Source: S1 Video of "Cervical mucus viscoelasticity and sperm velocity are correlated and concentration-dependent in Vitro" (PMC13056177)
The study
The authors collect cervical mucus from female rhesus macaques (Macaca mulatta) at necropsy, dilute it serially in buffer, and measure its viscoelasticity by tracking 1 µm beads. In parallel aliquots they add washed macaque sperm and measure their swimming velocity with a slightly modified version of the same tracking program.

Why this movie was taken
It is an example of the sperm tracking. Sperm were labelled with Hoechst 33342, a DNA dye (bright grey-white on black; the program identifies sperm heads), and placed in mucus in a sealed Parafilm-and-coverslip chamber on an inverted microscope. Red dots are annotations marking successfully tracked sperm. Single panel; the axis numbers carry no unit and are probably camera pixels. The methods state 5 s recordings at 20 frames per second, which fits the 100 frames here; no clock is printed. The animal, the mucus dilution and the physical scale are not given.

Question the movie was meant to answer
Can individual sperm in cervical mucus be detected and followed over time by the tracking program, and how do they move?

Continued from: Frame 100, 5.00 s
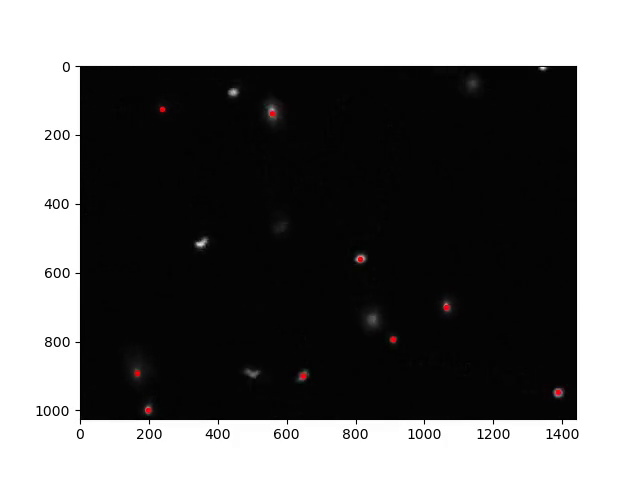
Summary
Macaque sperm, seen only by their Hoechst-stained nuclei, swim through cervical mucus driven by unseen flagella. Throughout the 5 s, the cells fell into three motility states. Fast swimmers crossed the field on many headings at similar net speeds, several times faster than four marked creepers. A fifth creeper, unmarked, slid out of a corner early. Two cells stayed put, apart from a very slight shift, and were perhaps dead or stuck. Swimmers came and went at the edges. From the start, nuclei swung sideways, smeared or flickered, fitting flagella that yaw and roll the flat head. Swimmers passed one another (1.72–1.82 s) and slow or still cells (1.97–2.37 s, 3.89–5.00 s) without being held. One bright sperm first crossed the field at nearly normal net speed, turned round at about 2 s, then repeatedly looped or swung. It netted about a tenth of its path by 2.73 s and about three-fifths by 3.48 s. A second swung widely at times and kept zigzagging to the end. The two quickest creepers slowed to about a third of their initial speed, so slow, fading mucus flow may have carried some of them, but another turned and quickened at about 4.1 s.

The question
The movie answers it partly. Individual sperm can be detected and followed: all six cells marked at 0.00 s carry markers at 1.57, 2.12, 3.48 and 5.00 s, and smooth fast swimmers are followed too. However, those six are creepers or still cells. Bright or wide-swinging swimmers often go unmarked (1.57, 3.48, 5.00 s); the looper carries a marker only at times between about 2.2 and 3.0 s. Markers also jump when nuclei merge (1.97, 2.73, 3.23 s). How they move is clear in outline: most fast cells progress steadily, some waste much of their path sideways, and others creep or hold still. True speeds, beat frequency and any effect of mucus stiffness cannot be read, because the scale and dilution are unstated and only one sample appears.

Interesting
1. Creepers share a drift at first, then part. Early on, three of the five slow cells move almost identically. The two quickest marked ones then slow gradually, while another turns and speeds up almost against the rest. Mucus relaxing after mounting, plus weak beating or uneven flow, could explain this. I am confident of the slowing and the turn, but not of their cause. Dead sperm and beads tracked together at several depths would separate flow from swimming.

2. One sperm changes from progressive swimming to near-stationary looping, with spells of better progress, while a neighbour runs straight through the same area. This could be the onset of intermittent hyperactivated-like beating, a flagellar defect, brief tail snags, or a loss of rolling, which makes mouse sperm swim in circles [PMC4354980]. I am fairly sure of the behaviour and of the cell's identity, which can be followed from frame to frame. High-speed imaging of labelled flagella, with and without a CatSper blocker, would help.

3. Some nuclei flicker nearly every frame while neighbours stay bright, probably because flat heads roll. This could report beat-linked rolling in mucus, but 20 frames per second may alias it. Imaging above 200 frames per second across dilutions would test that.

